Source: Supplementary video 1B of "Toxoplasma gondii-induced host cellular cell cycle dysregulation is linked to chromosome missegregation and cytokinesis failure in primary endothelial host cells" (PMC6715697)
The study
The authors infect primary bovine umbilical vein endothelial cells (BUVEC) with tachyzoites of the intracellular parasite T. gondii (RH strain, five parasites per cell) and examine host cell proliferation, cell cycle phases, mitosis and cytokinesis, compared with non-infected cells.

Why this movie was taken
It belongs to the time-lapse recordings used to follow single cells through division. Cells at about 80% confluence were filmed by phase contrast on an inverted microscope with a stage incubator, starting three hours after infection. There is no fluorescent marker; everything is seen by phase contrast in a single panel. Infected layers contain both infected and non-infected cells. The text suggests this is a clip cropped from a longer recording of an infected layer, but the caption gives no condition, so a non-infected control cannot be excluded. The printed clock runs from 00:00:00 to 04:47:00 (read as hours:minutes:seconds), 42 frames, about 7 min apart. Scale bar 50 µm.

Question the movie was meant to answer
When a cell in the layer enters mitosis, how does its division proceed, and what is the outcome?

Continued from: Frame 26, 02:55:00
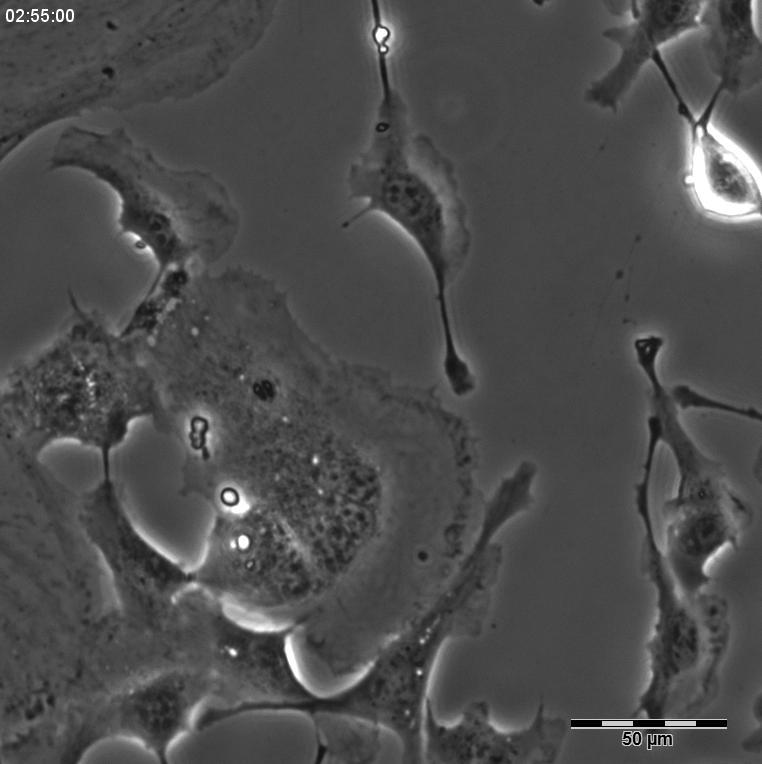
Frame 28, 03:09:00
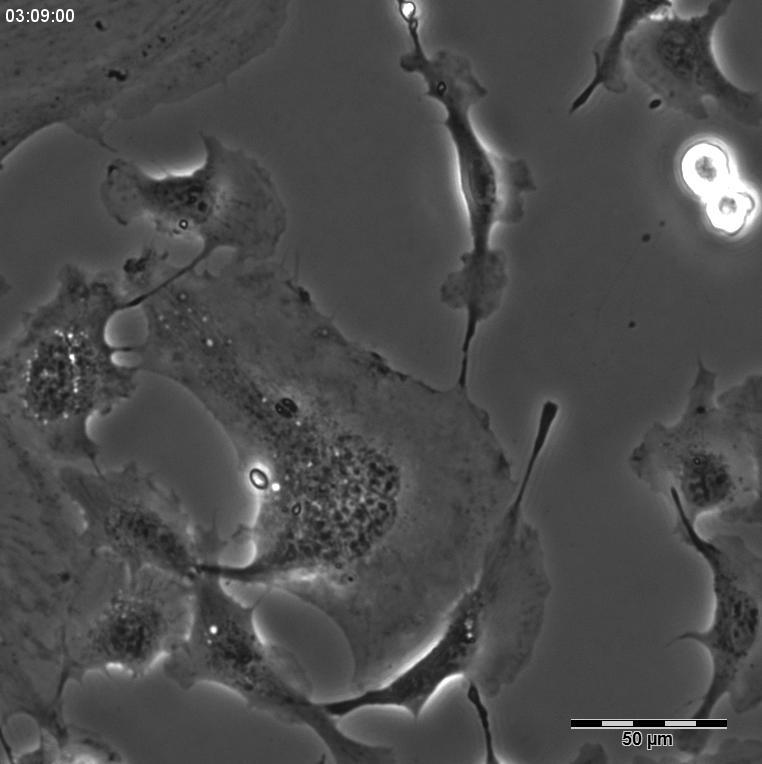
The giant cell's main mass has rebuilt an interphase-like centre, and its second cleavage has almost certainly failed. The pale seam was fading at 03:02 and is now gone, leaving a single field of dark clumps about 40 µm across inside continuous cytoplasm. This resembles the pattern before mitosis. Clumps that vanish at mitotic entry and return at exit behave like nucleoli, which disassemble and re-form each cycle, probably in one lobed nucleus or several packed ones; many micronuclei would look similar. A faint notch at the field's edge may mark a boundary between nuclei.

The crescent daughter is pulling clear with its own clumpy centre, and new gaps have opened between it and the main mass, crossed by a short thin strand. The third piece now spreads like a small cell around an elongated granular centre about 25 µm long. Only a hair-thin thread runs from it to the crescent daughter, but a taut dark process ties it to the main mass. Three unequal bodies have therefore emerged, though none is proven to be fully cut off.

The collapsed neighbour was in mitosis, not retracting from contact: still undivided at 03:02, it has since lost its tethers and cleaved into two similar round lobes, each with a granular centre.

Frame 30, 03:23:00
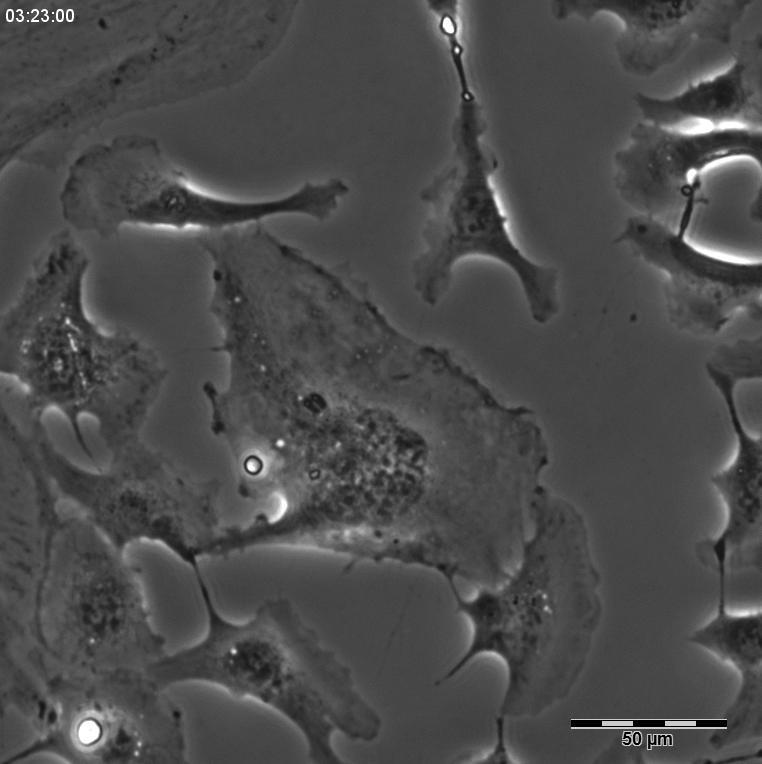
The giant cell's main product and its crescent daughter have now probably separated along their facing edges. At 03:16 cytoplasm still linked them around a widening gap. By 03:23 both had withdrawn, leaving 20–40 µm of bare substrate with no clear strand. The link was probably pulled apart by traction, though regulated abscission is not excluded. The third piece, with dark nucleolus-like spots in its granular centre, has not parted: at 03:16 a taut dark process about 20 µm long ran from it into the main mass, and by 03:23 that process had thickened. The division has thus yielded three bodies, two of them still tied together.

The larger daughter is polarising. Its lower lamella pulled back by tens of micrometres within 7 min, while its ruffled far edge advanced about 10 µm and the clump field followed. That field stays single, supporting a failed second cleavage. The dark subdivided body moved with it, so it is probably inside the cell, but its identity remains open.

The third dividing cell exited mitosis normally: its round lobes flattened within 7 min, and its spreading daughters now share a bridge about 20 µm long, so abscission is pending.

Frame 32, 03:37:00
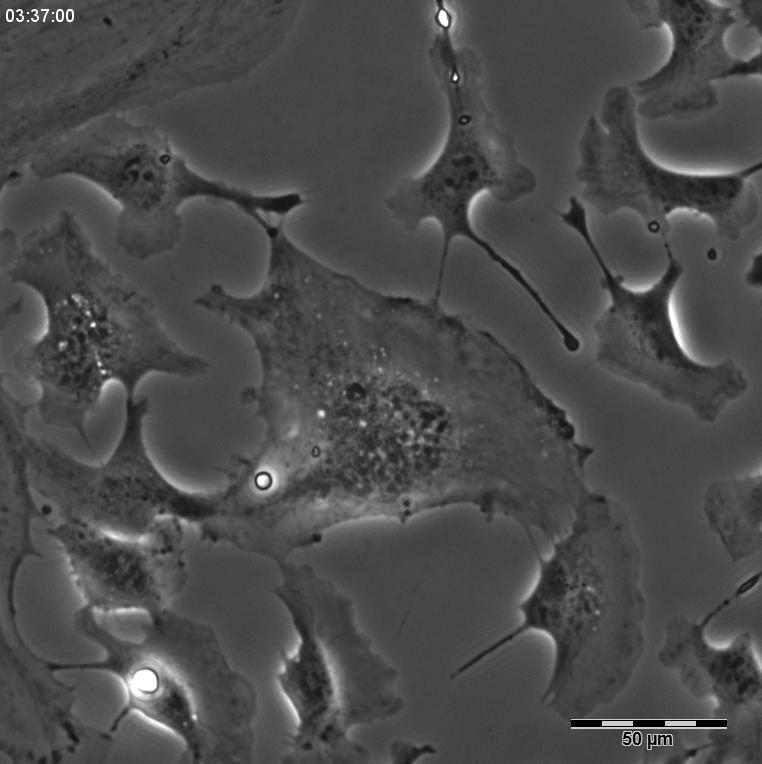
The giant cell's larger daughter is taking up cytoplasm from its third piece while migrating. The taut process that joined them swelled by 03:30 into a thick dark arm and is now a broad cytoplasmic band, so this link is widening rather than being cut. That fits regression of an unfinished cleavage, though two cells sliding over each other could look alike. The substrate between the larger daughter and the crescent daughter stays bare with no strand, which supports separation there.

The larger daughter's outer edge advanced about 10–15 µm, the clump field followed by a similar distance, and its broad upper corner narrowed to a tail-like process. Actin assembly at the front and contraction at the rear probably drive this. The field has not split, so the second cleavage still looks failed. The dark subdivided body still travels with the field but is less distinct, so no parasite growth can be inferred.

The third dividing cell's daughters have spread in opposite directions, and their thick bridge thinned by 03:30 to a fine, faint thread. It is probably close to parting, but abscission is unproven.

The spread cell above the giant daughter repolarised: its two forward lobes became thin tails while a lamella opened on the opposite side. Contact inhibition is possible, but this began before clear contact.

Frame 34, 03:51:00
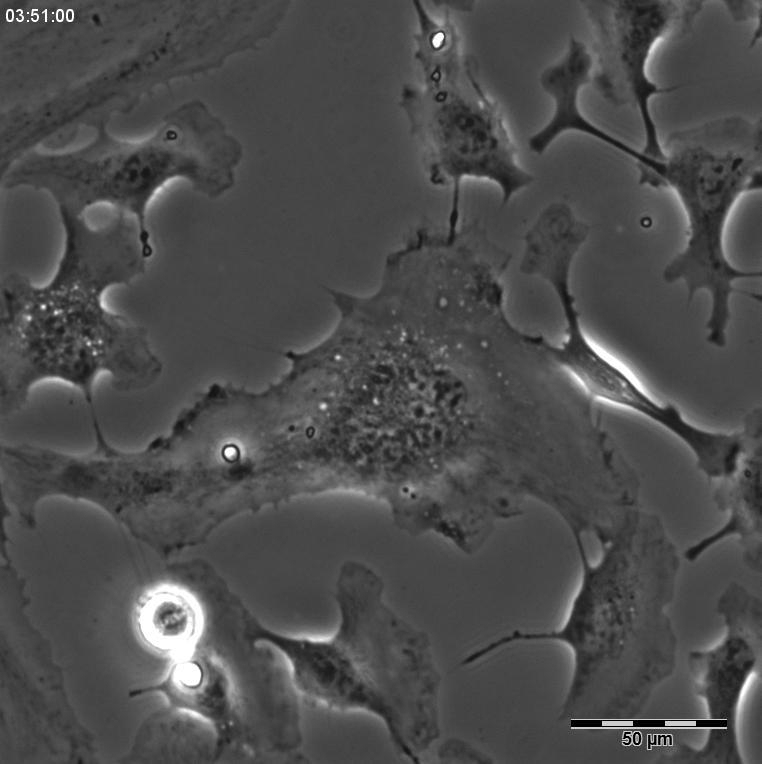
Another neighbour, below the giant cell's larger daughter, has probably entered mitosis. It was drawing in but still flat at 03:37. By 03:44 it was a refractile oval about 20 by 25 µm, and it is now nearly spherical, about 22 µm across, with fine retraction fibres to its old footprint. Its centre is dark and granular, but no plate or furrow is resolved, and seven minutes since full rounding is no delay. The small bright body touching it was already there before rounding, so it is not a daughter lobe.

The giant daughter keeps one undivided clump field, so nothing reverses the failed cleavage. The third piece no longer has an outline of its own: from 03:44 its granular patches lie in a band of cytoplasm that runs without a visible break into the giant daughter. The two have probably re-merged through their unsevered link, but overlap cannot be excluded. The giant daughter's upper-left corner thinned into a tail by 03:44 and was then withdrawn, while ruffles advanced about 15 µm along its upper edge, as expected of actin-driven repolarisation.

The third pair's thread is no longer visible, so those sisters have probably parted. One has narrowed into a refractile spindle where the giant daughter's edge reaches it; contact-triggered contraction is plausible.

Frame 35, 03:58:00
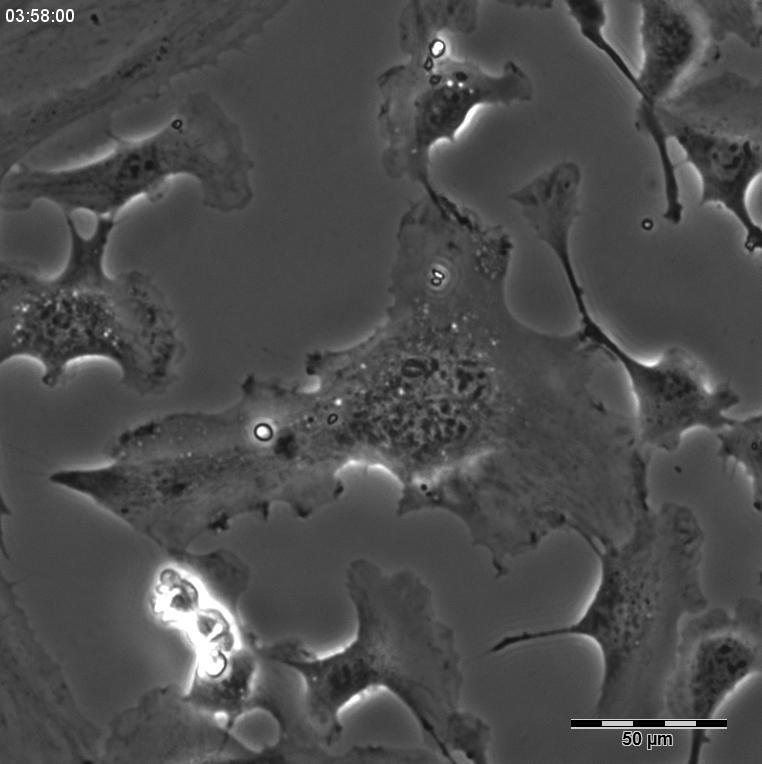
The fourth rounding cell has very probably divided, which confirms mitosis. About 14 min after it first stood up as a refractile oval, it has pinched into two similar lobes, each with a dark centre and small blebs at its outer end. Polar blebbing probably vents cortical pressure while the actomyosin ring closes, as in the second pair. Apoptotic blebbing could look similar, so re-spreading should decide. The third bright body at the lower end is probably the small one that was there before, so this is not a second three-way cleavage.

The giant daughter keeps a single clump field about 40 µm across, still consistent with a failed second cleavage. The band holding the third piece's granular patches has drawn its far end into a point and moves as part of the same outline, which favours re-merging. Its upper lamella advanced about 8 µm, and the cell it touches there pulled its body away, leaving a tail and spreading sideways, which fits contact inhibition of locomotion.

The third-pair sister that had narrowed has re-flattened some 20 µm away behind a long tail, so its contraction was transient and migratory.

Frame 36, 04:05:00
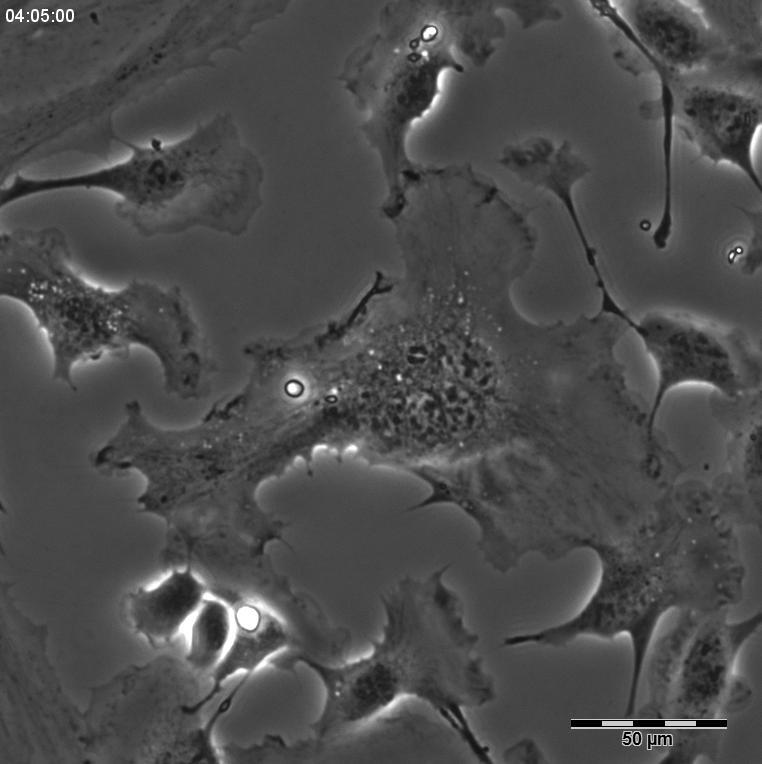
The fourth dividing cell has left mitosis normally, and its re-spreading rules out the apoptotic blebbing I had left open. Within 7 min both refractile, blebbing lobes have sunk into smooth, dark bodies divided by a clear cleft, as expected when Cdk1 activity falls, cortical tension relaxes and adhesions re-form. The left daughter is ahead, about 20 µm across with a ruffled fringe, while its sister stays narrower, a mild asymmetry like that in the second pair. They still lie side by side, so abscission is unproven. The small bright body stayed round and now lies over the adjacent cell, confirming that it was not a third daughter.

The giant cell's larger daughter keeps one undivided clump field, so the failed second cleavage stands. The arm carrying the third piece's granules has lost its pointed end and shortened toward the field, again as one outline with the giant daughter. The upper lamella has advanced and widened by about 10 µm while the cell above moves off, trailing a tail. Below the field the margin has drawn back into a concave arc with small blebs, probably local actomyosin contraction.

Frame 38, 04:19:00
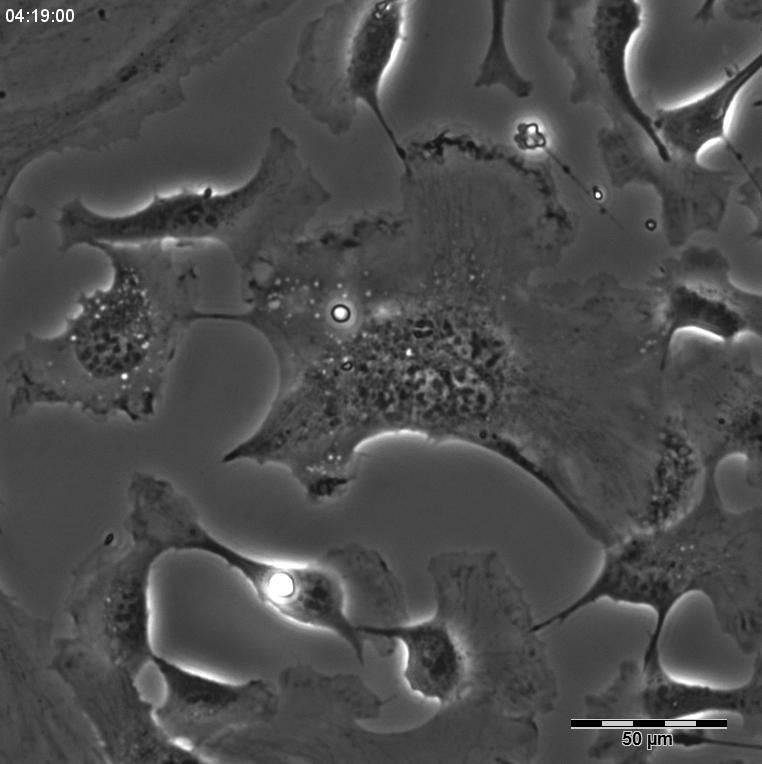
The fourth pair has finished re-spreading, again a normal mitotic exit. By 04:12 both daughters had flattened with granular centres and a rounded gap opened beside them. By 04:19 they were elongating apart, still touching at a narrow point, so abscission remains unproven.

The third piece of the giant cell has been absorbed into the larger daughter's outline. At 04:12 it was still a dark granular patch at that daughter's lower-left corner, held by a single tether; by 04:19 the tether had let go, the corner had drawn into a short spur, and no separate granular centre could be told from the clump field. Re-merging is likely, but a nucleus tucked above or below would look similar. The larger daughter's ruffled upper lamella advanced about 10 µm, and its lower edge lost its blebs and pulled into taut concave arcs, as expected of contractile actin cables strung between adhesions. Faint curved pale lines within the field could be boundaries between packed nuclei. The crescent daughter, in view since it split off, touched it again at 04:12 and then narrowed to a thin process, so this is renewed contact, not a persistent bridge.

Nearby, a withdrawing cell's long tail beaded and broke, leaving a refractile membrane remnant, probably through failed rear detachment.

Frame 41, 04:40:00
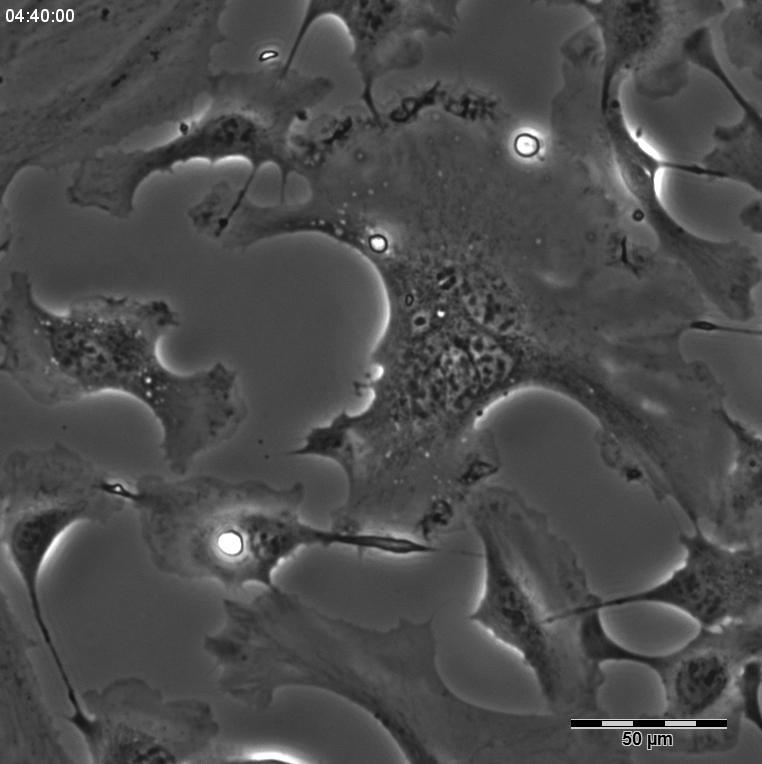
The giant cell's larger daughter now shows clear internal partitions, the best evidence yet that its failed cleavage left several packed nuclei or one deeply lobed nucleus. Curved lines, already plain at 04:26, split the clump field into compartments about 11–20 µm long, although complete nuclear envelopes are still not traceable. Beside them a rounded clear body about 6 µm across with one dark spot has come into view; it resembles a micronucleus, which lagging chromosomes would leave, but a vacuole is possible. The dark paired body persists without obvious multiplication, and its identity stays open.

The cell remains motile. Its upper front advanced about 10 µm and a new ruffled lamella extended downward, while its left margin retracted by about 30 µm into a taut, blebbed arc, probably through actomyosin contraction. The thin link to the crescent daughter was lost by 04:26, and about 40 µm of bare substrate now separates them, so the renewed contact was transient.

The fourth pair has probably separated. At 04:26 its daughters were joined only by a straight strand about 20 µm long, and by 04:33 the strand was gone and they had moved apart. The cell bearing the bright body and its right-hand neighbour also pulled apart, to a hair-fine thread, but neither is a daughter of that division.

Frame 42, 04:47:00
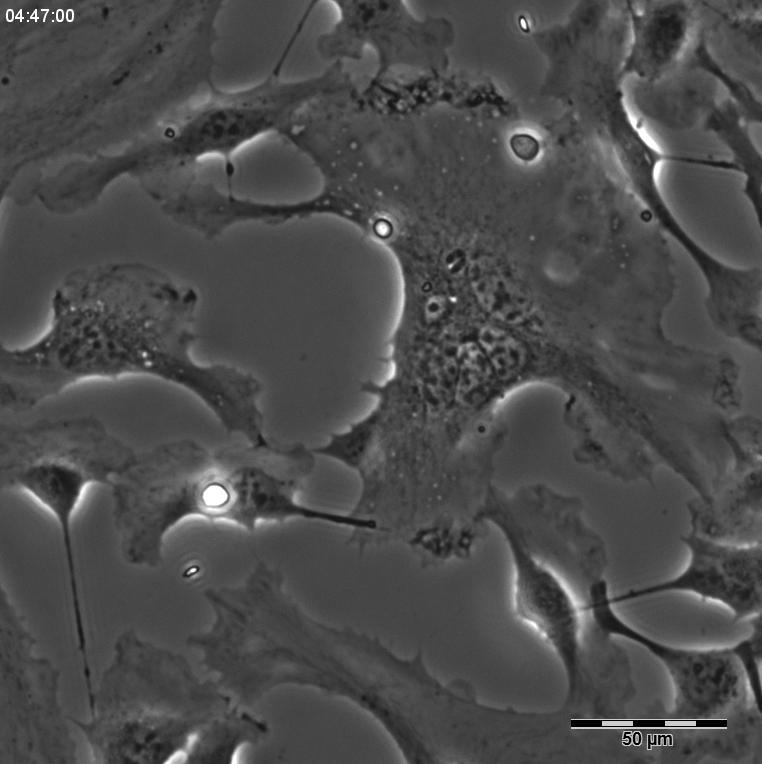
The giant cell's larger daughter ends the clip alive, spread and in interphase, with the product of its failed cleavage now clearer. Its clump field resolves into several rounded compartments about 10–20 µm across, each holding dark nucleolus-like bodies, so several packed nuclei or one deeply lobed nucleus remains the best reading. The small clear body with a single dark spot persists beside them, probably a micronucleus. The left margin keeps a few blebs and has withdrawn a few micrometres, probably under contractile tension.

The crescent daughter, also alive with one clump-filled centre, raised an upper lamella by about 10 µm while its opposite lobe narrowed.

Below, the hair-fine thread is gone and the bright-body cell's process has shortened by about 20 µm to a blunt tip, which is ordinary detachment of two migrating neighbours.

Overall, four cells divided in two without visible failure, while the giant one was delayed and cleaved three ways. Two lobes merged again, and a small third piece drawn from the crescent was apparently taken back, leaving two unequal products. The giant cell was abnormal from the start, so the clip cannot assign this to *Toxoplasma*.

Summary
These endothelial cells divide by loosening adhesions, rounding up, presumably building a spindle, cleaving with an actomyosin furrow, re-spreading and crawling apart. Four ordinary cells divided in two. The first was round at 00:21 and furrowed at 00:35; the second was round at 00:49 and furrowed at 01:03; the third collapsed at 02:41 and cleaved by 03:09; the fourth was round at 03:51 and cleaved at 03:58. All the daughters re-spread.

The giant cell, probably binucleate or polyploid, lost its dark clumps by 00:56, drew in at 01:24 and was round at 01:31. It first indented at 02:06, about 35 min later, and showed three lobes by 02:13, probably on a multipolar spindle. Two lobes merged from 02:41, and their seam was gone by 03:09. The third lobe spread as a crescent. Most of it became a compact daughter that parted from the main mass by about 03:23, but a small piece with its own granular centre was drawn off it from 02:41. That piece stayed tied to the main mass, the tie widened from 03:23, and by 04:19 the piece had no outline of its own. By 04:47 the larger daughter was spread and migratory, with several nuclear compartments and a probable micronucleus.

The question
The movie answers partly. Division from rounding to cleavage and re-spreading is clear in the ordinary cells (00:21–00:42, 00:49–01:17, 02:41–03:23, 03:51–04:12), each yielding two daughters without obvious arrest. The giant cell was delayed, cleaved three ways (01:31–02:13), then partly failed cytokinesis (02:41–04:19), leaving two unequal products, the larger multinucleate or with a lobed nucleus (04:26–04:47). Chromosomes, spindles and regulated abscission were never resolved. Infection was not established in any dividing cell, and the giant cell was abnormal from the first frame. In other work, infected human and bovine cultures contain more binucleate cells and more centrosomes per mitotic pole (PMC10996137), so the outcome is of the kind expected, but it cannot be attributed to *Toxoplasma* here. No cell visibly died in mitosis.

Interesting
1. The giant cell still entered and left mitosis. Its two groups of nucleolus-like clumps suggest that an earlier failed division had not stopped its cycle, and that extra centrosomes split the cortex three ways. In tetraploid 3T3 cells about 15–18% of mitoses go multipolar (PMC3208627). I am confident of the three-way cleavage, less so of its cause. Live imaging of labelled DNA, tubulin and centrosomes, with ploidy measured in infected and control layers, would test this.

2. Cytokinesis seems to have been undone twice, early between two lobes and again an hour later when the small third piece flowed back through its unsevered link. Confidence is high for the first and moderate for the second, because overlap can mimic fusion. A membrane label with a cytoplasmic dye loaded into one partner would decide. By contrast, the first ordinary pair's bridge stretched to about 35 µm and parted around 01:31–01:52, perhaps with help from traction.

3. A dark, subdivided body about 7 µm wide lay by the giant cell's centre before mitosis (01:10–01:24), and a similar one travelled with the larger daughter to the end as a pair of dark halves. It could be parasites in a vacuole inherited through mitosis, or debris; confidence is low. Absence of multiplication means little, since one tachyzoite division cycle takes about 7 h (PMC12345243). Fluorescent tachyzoites and a vacuole-membrane stain would decide.

